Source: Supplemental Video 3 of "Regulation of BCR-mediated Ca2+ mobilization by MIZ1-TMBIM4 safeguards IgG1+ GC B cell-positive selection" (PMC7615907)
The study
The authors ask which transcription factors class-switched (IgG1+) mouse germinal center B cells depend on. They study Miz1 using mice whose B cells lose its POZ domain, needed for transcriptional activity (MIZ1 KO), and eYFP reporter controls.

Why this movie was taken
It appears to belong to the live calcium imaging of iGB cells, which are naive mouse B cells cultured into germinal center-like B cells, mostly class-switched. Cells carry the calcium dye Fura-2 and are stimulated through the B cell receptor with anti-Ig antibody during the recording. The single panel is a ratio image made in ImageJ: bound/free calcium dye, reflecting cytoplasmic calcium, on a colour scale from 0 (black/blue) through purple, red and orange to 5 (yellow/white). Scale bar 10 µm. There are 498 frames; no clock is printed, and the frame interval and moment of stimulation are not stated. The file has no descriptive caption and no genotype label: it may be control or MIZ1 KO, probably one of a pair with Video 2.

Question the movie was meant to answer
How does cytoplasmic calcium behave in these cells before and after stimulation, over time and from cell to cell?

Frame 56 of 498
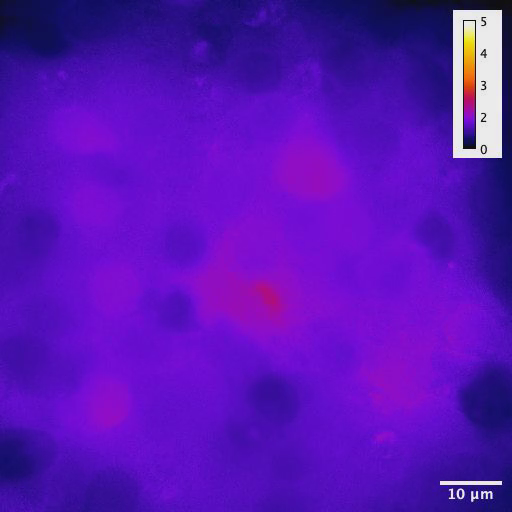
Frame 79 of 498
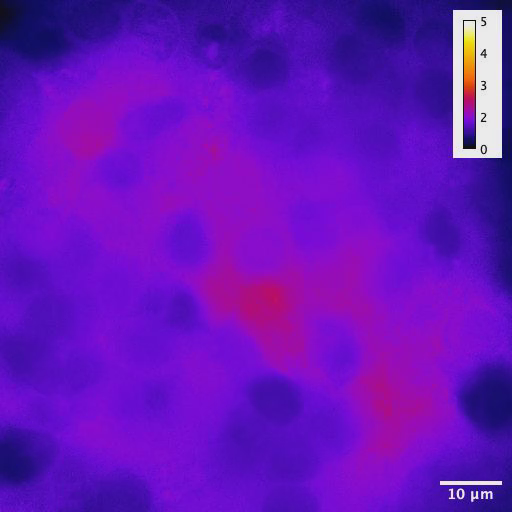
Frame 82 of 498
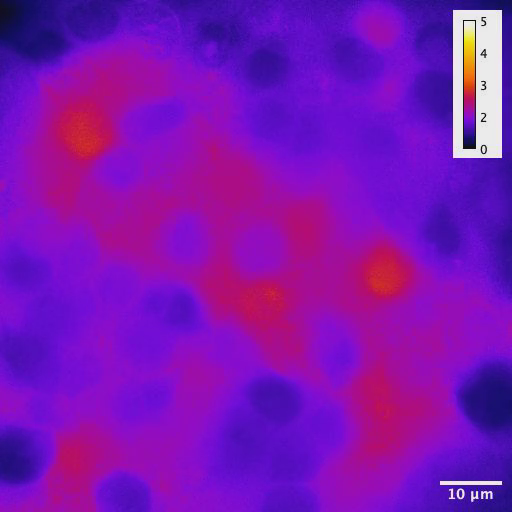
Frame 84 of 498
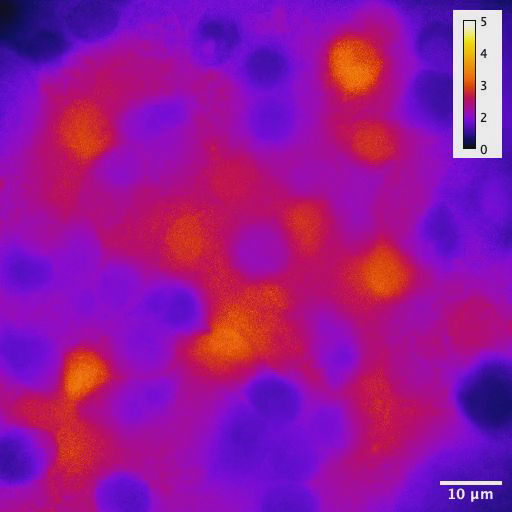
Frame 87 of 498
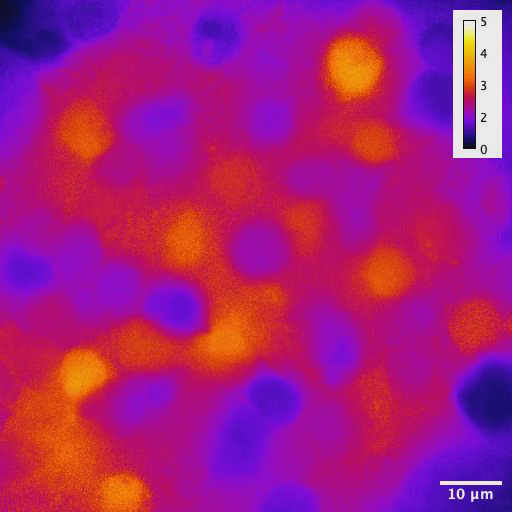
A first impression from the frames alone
The repeatedly pulsing edge cell is about twice the width of the other cells and may not be a B cell. Frames: in the sheets at 15, 285, 291, 417 and 427 the visible arc spans roughly 70-75 pixels against a 46-pixel, 10 µm bar. That makes the cell about 16 µm across, while the round responders are about 8 µm. In the sampled surge frames (79-116) no distinct body stands out at this place, although neighbouring cells fire. The notes record pulses near 14/27, 174/185/193, 278/291/304 and 415/426, with similar short spacing before and after the surge. Established knowledge: induced germinal center B cells are commonly grown on CD40L/BAFF-expressing fibroblast feeders, and fibroblasts can show calcium oscillations without a B cell receptor. Inference: this may be a carried-over feeder or another large non-B cell (or a large blast or plasmablast) whose oscillator ignores anti-Ig. That would change the notes' reading of tonic receptor signalling. The culture method for these cells is not stated, and only part of the cell is visible.

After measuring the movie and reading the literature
One outsized pulsing cell, no clear antibody response
In one movie of cultured mouse B cells, a single cell about twice as wide as the others pulses calcium in four bursts before and after the antibody that excites its neighbours, shows no clear response to that antibody, and may be a leftover fibroblast feeder cell, though its identity was not tested.

Identity cannot be tested from these files: there is no marker, raw channel or inhibitor. What follows is one cell, four bursts.

The size observation holds. The visible cap of the upper-left edge cell fits a circle about 21 µm across in the two best pulses (20.6-26 µm over all four burst onsets), with a chord of 17-19 µm. Five round cells measure 7.4-8.7 µm, and none of 53 compact events exceeded 10.7 µm, although two larger diffuse events of 13.6 and 14.5 µm occur. Its edge is blurred, but simulated blur of that strength brings an 8-12 µm body only to 12-14 µm. The dark disc it leaves in the anti-Ig surge gives 18-20 µm in three of four fits, 14.5 in the fourth.

Bursts start at frames 14, 175, 278 and 416, one before stimulation and three after. In the surge the inside rises 0.45 against 1.08 outside, slowly and without a burst. That is mostly what glow from neighbours predicts. Against complete silence, it decays more slowly than the adjacent glow, nearer the field mean, and rises more than the dark body beside it. A weak slow response of its own stays possible. Three intervals cannot show resetting.

Figure 5B identifies this movie as MIZ1 KO and Video 2 as eYFP, at about one second per frame. Video 2 has two oversized calcium-active bodies. One, on the left edge, does not rise with anti-Ig and later makes one slow transient. The other pulses before stimulation, but signal at its site does rise in the surge. So oversized active bodies are not specific to Miz1 loss; repeated bursting was seen once.

The likeliest identity is a carried-over feeder. The source uses 40LB feeders for iGB cells, another group removes them with an antibody step, and cultured human myofibroblasts pulse spontaneously at 0.41 per minute, close to about 0.48 bursts per minute here. But pulsing plus silence does not identify a non-B cell: eleven B-size sites pulse before stimulation, and two stay darker than their surroundings in the surge. Only size separates the edge cell, and a giant B-lineage blast remains possible.

The paper does not mention this cell, and its stills miss all four burst onsets. For this one cell, the pulses should not be taken as evidence of tonic B cell receptor signalling without H-2Kd and B220 staining.

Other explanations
1. Large blast, plasmablast or polyploid B cell, with low or unresponsive receptor: about 25%. For: 11 B-size sites pulse before stimulation; 2 of 11 stay darker than their surroundings in the surge, 9 of 11 are brighter, some only by 0.04-0.08 (sites, not tracked cells, and two may be one cell). Against: about 20 µm exceeds all 53 compact events (maximum 10.7 µm).
2. Macrophage or other large carried-over cell: about 10%, counted in the non-B total; not separable here.
3. Ordinary B cell enlarged by defocus: under 5%. Simulation reaches 12-14 µm; the surge shadow gives 18-20 µm in 3 of 4 fits, but the fourth gives 14.5.
4. Clump of B cells firing together: about 3%. Contour circular to 0.11-0.2 µm; halves rise within one frame in 4 of 4 bursts, though the lower half stays brighter later.
5. Optical or edge artefact: under 5%. Caution: both movies have a body on the left edge at similar height. Against: different timing, size and sharpness; it shadows the surge.
6. Weak slow anti-Ig response by this cell: about 20%, overlapping the above; favoured by the 0.45 rise and slow decay, and it would weaken the non-B reading.

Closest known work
PMC3187810 (opened), nearest for behaviour: Fura-2, spontaneous calcium activity in 55% of cultured human bladder myofibroblasts, 0.41 peaks per min. Same: slow unprovoked transients. Differs: human, adherent, known identity.
PMC10641807 (opened), nearest for culture: same 40LB iGB system, feeders removed with anti-H-2Kd. Differs: no calcium finding in the passages read.
PMC7615907 (source, opened): same movie; only pooled anti-Ig responses.
PMC12079508 (opened): feeder cultures need processing to prevent feeder contamination; human B cells, no calcium finding.
PMC5983841 (opened): NIH 3T3 store-operated entry; no spontaneous bursts in passages read.
PMC12354650 (abstract opening only): spontaneous oscillation in neutrophil-like cells.
Left as new: one oversized bursting cell in an iGB calcium movie, identity unknown.

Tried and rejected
Defocus alone (simulated). Clump. Frozen or repeated frames. Cell absent in the surge (dark disc in place). Resetting by anti-Ig: 3 intervals (161, 103, 138), too few to test. Spill-over as the whole of the inside rise: not established, because decay differs from the adjacent glow. Circle fits to secondary peaks were poor and unused. Video 2 edge diameter unconstrained (46-55 µm), so chord only. Pulsing plus silence as proof of a non-B cell: dropped after counting B-size pulsers.

